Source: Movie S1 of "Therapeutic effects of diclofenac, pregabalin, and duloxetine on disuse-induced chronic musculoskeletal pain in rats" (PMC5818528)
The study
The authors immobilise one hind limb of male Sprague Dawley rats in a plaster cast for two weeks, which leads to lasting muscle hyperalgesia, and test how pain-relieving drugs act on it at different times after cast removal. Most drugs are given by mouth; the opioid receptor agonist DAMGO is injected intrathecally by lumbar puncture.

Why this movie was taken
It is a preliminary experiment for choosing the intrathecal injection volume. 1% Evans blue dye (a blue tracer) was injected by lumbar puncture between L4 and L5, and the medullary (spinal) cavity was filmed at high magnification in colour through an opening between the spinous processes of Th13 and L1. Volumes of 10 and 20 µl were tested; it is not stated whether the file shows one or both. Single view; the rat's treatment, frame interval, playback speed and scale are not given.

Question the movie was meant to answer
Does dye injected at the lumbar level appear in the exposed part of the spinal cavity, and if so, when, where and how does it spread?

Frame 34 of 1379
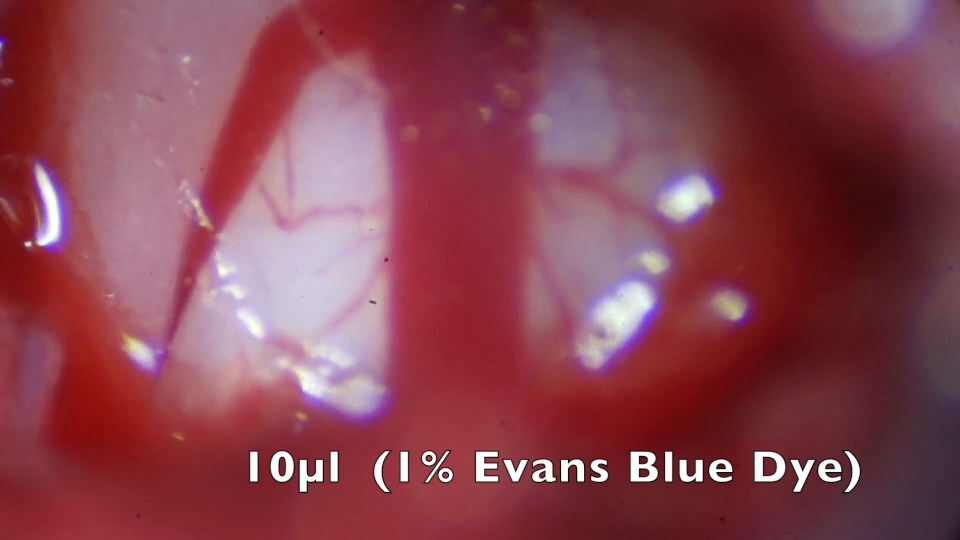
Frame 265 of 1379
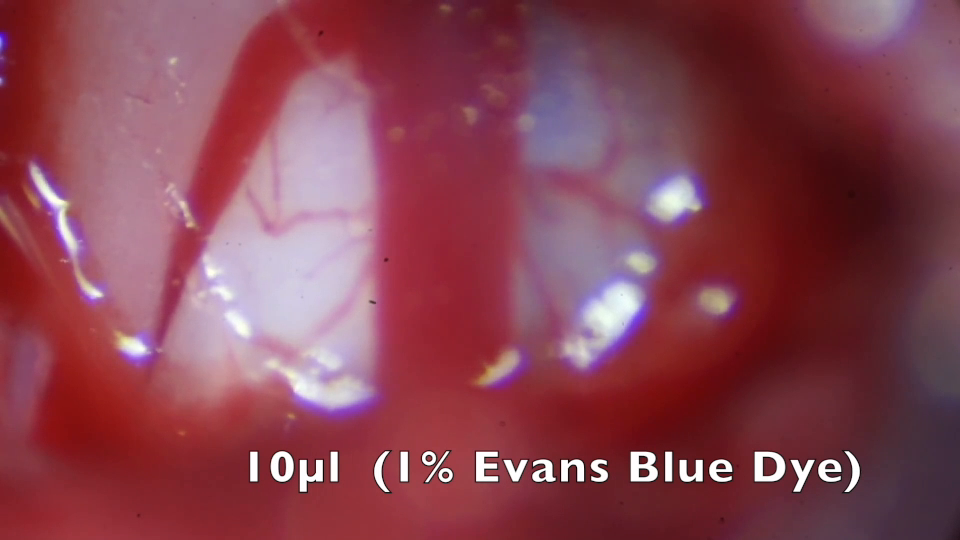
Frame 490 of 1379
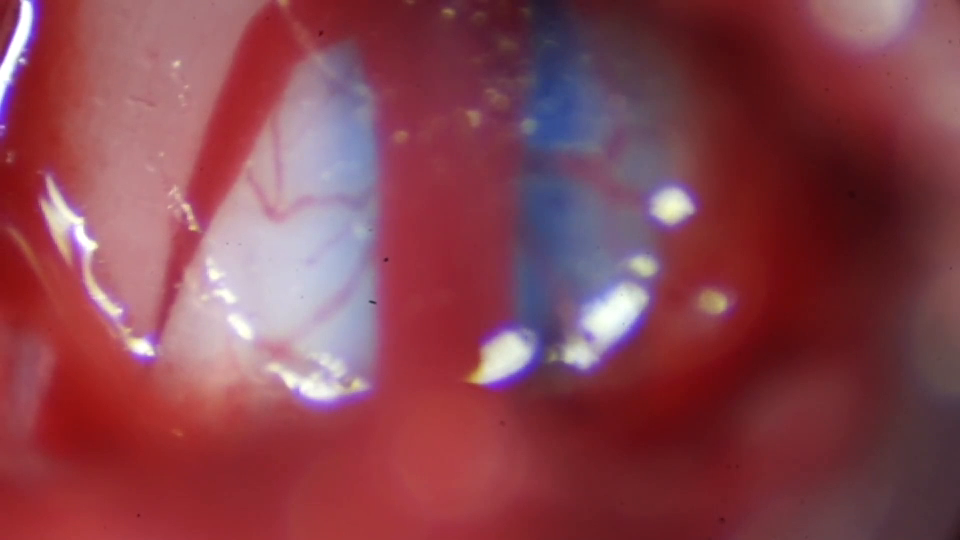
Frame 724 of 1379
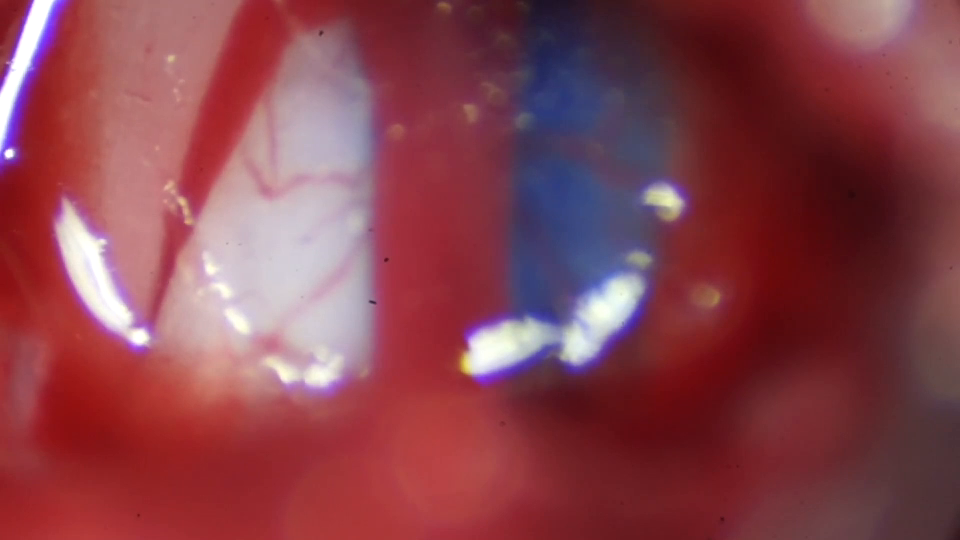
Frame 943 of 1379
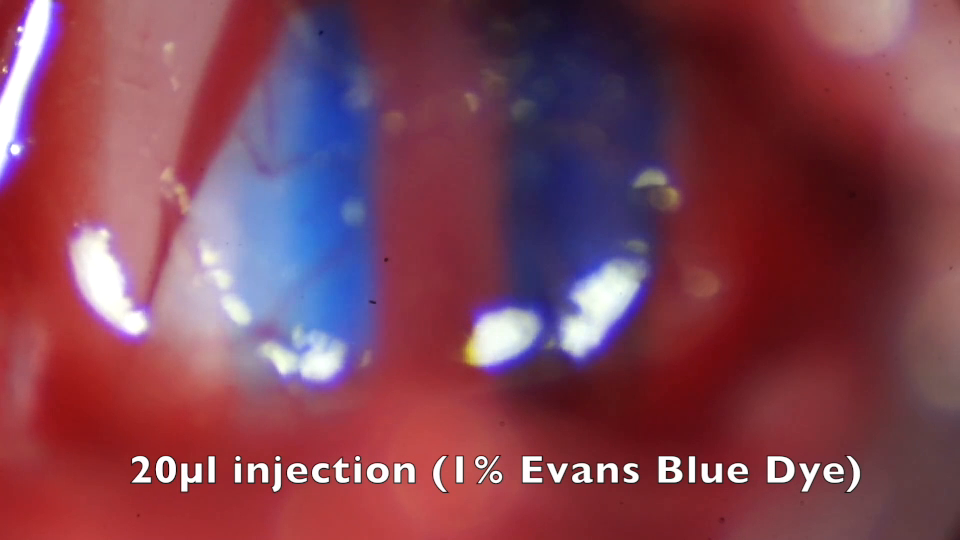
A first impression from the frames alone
One side clears almost completely while the other keeps and then gains dye. Seen: after the surge stains both sides, the side near the oblique vein fades to nearly pale lilac by about frame 650, while the other stays blue and deepens. Camera colour shifts affect the whole view, so they cannot produce opposite trends on the two sides. Inference: clear CSF may flush one side, dye may leave by a nearby root sleeve or through the opened canal, or dyed fluid may shift across or along to the other side. The background describes volume and reach but not unequal clearance.

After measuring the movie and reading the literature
Spinal dye clears left, refills right
In one rat, after a small dye injection into the lower spine, both sides of the exposed cord turned blue and began to fade, and then a further pulse of dye darkened only one side while the other washed nearly clean.

The cause could not be tested: this is one rat, one view and one episode, with no record of the needle side, posture or injection timing.

The movie looks down on a living rat's spinal cord while blue dye is injected several segments away. A red midline band divides the view. The first reader noticed that one side goes pale while the other stays blue and deepens. That is real, but measurement changes the story behind it.

After alignment and colour correction, dye density on the left falls from 0.37 to 0.12 between frames 310 and 684, and on the right it goes from 0.76 to 1.09. Moving the regions does not change the order, and undyed tissue stays nearly flat. Tracking the right side by its own edge gives the same result. The left loses roughly 70-93% of its dye signal.

The right does not simply hold on to dye. Until about frame 475 both sides fade, the left by a third and the right by a seventh. Then dye rises on the right alone over about one breath, matched for breathing phase, while the left keeps fading. The opposite trends therefore come mainly from one extra, one-sided arrival.

The simplest account is uneven delivery: the right receives more dye, and the left's weaker share is soon replaced by clear fluid. The right also shows faint early staining and responds first to the larger dose. One measurement narrows this: in the first main surge both sides reach half-height within three frames, so the right does not lead everywhere. If a breath takes about a second, clearance takes seconds, which suits bulk flow (inference).

Rivals remain. Reflections grow at lower right and the right signal swings strongly with each breath, so dye pooled or lying outside the subarachnoid space there is possible. The field shifts during the pulse; the rise starts only a few frames earlier. Dim, oblique light on the right makes its slower fading weak evidence. The midline is covered.

The apparently continuous recording suggests that the 20 µl dose followed the 10 µl dose in the same animal with dye still present, so the volume comparison would be cumulative (inference).

The paper uses the movie only to choose a volume, and the figures opened show no dye. One-sided intrathecal spread is known clinically and lateral, breathing-driven tracer flow in rats. What is left is a seconds-scale example needing repeats with a known needle side.

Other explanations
1. Different compartments (part epidural or subdural, or fluid pooling at the wound on the right), 23%. For: bright reflections grow at lower right, 335 to 1410 px by 701-800, left 422 to 529; breathing swings right OD by 0.30-0.66 against 0.05-0.12 on the left at 477-680. Against: stain follows the strip beside the midline in the maps. Not excluded.
2. Body shift or tilt moving dye to the right, 12%. For: position step of about 10 px vertically and 5 px horizontally, frames 502-508, inside the pulse. Against: phase-matched right density already rose 0.78 to 0.97 by 496-502, just before the step; the left had been fading for 70-100 frames. The margin is only a few frames. Tilt as a purely optical effect is unlikely because B/R on the right rises and undyed patches stay flat.
3. Faster left outflow by a root sleeve or the opened canal, 4%. For: the left clears. Against: no outflow stream seen in the frames viewed; pace too fast for absorption (inference).
4. Camera colour or exposure drift, 1%. Real but small; cannot give opposite trends.

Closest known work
Nearest opened: PMC13730890 (by keyword), human unilateral spinal anaesthesia: density and posture make intrathecal drug favour one side, with redistribution if moved early. Same: one-sided intrathecal spread. Differs: deliberate, minutes long, block measured and not dye.
PMC8822685 (opened by keyword): live near-infrared imaging in rats; cisternal tracer moves caudally along the lateral aspects of the canal, respiration being the driver. Same: live tracer, lateral paths, breathing. Differs: cervicothoracic, cisternal, no left-right difference in passages read.
PMC13621999 (opened by keyword): mouse intrathecal contrast enters bilaterally, reaching nearby segments in about 6 min; slower sampling.
PMC10561273 (opened by keyword): bench model of injection jets and dispersion; no sides in passages read.
PMC11376581 (opened by keyword): methylene blue in rat cadavers, success and failed paravertebral routes.
PMC6434898 and PMC12777593 (opened by keyword): rat tracer studies; no side asymmetry in passages found.
PMC10216595 (opened): rodent technique review; no match for unilateral, asymmetr, dye or Evans.
PMC9960470 and PMC11273714 (abstract openings only): CSF leaving along spinal nerves or roots.
Left as new: opposite dye trends on the two sides of one exposed rat cord within a few breaths.

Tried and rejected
- Camera drift as the cause: rejected; undyed patches stayed within 0.07 OD (midline band up to 0.09) while the sides moved oppositely.
- Left-only alignment creating the right rise: rejected; right-edge anchoring and breath matching give the same rise.
- My earlier claim that the right clearly led the first surge: narrowed; half-height times differ by 0-3 frames.
- Hidden cut near 500 or between doses: breathing motion runs through both and no frame-difference outlier appears, but only every third frame was decoded.
- A decay rate for each side: not relied on. The second pulse ends the right-hand fit, and left half-times range from 105 to 664 frames in medial and upper regions by normalisation.
- A front travelling along the cord: onsets differ by only a few frames, so direction was not resolved.
- Two alignment scripts failed technically before the working one.

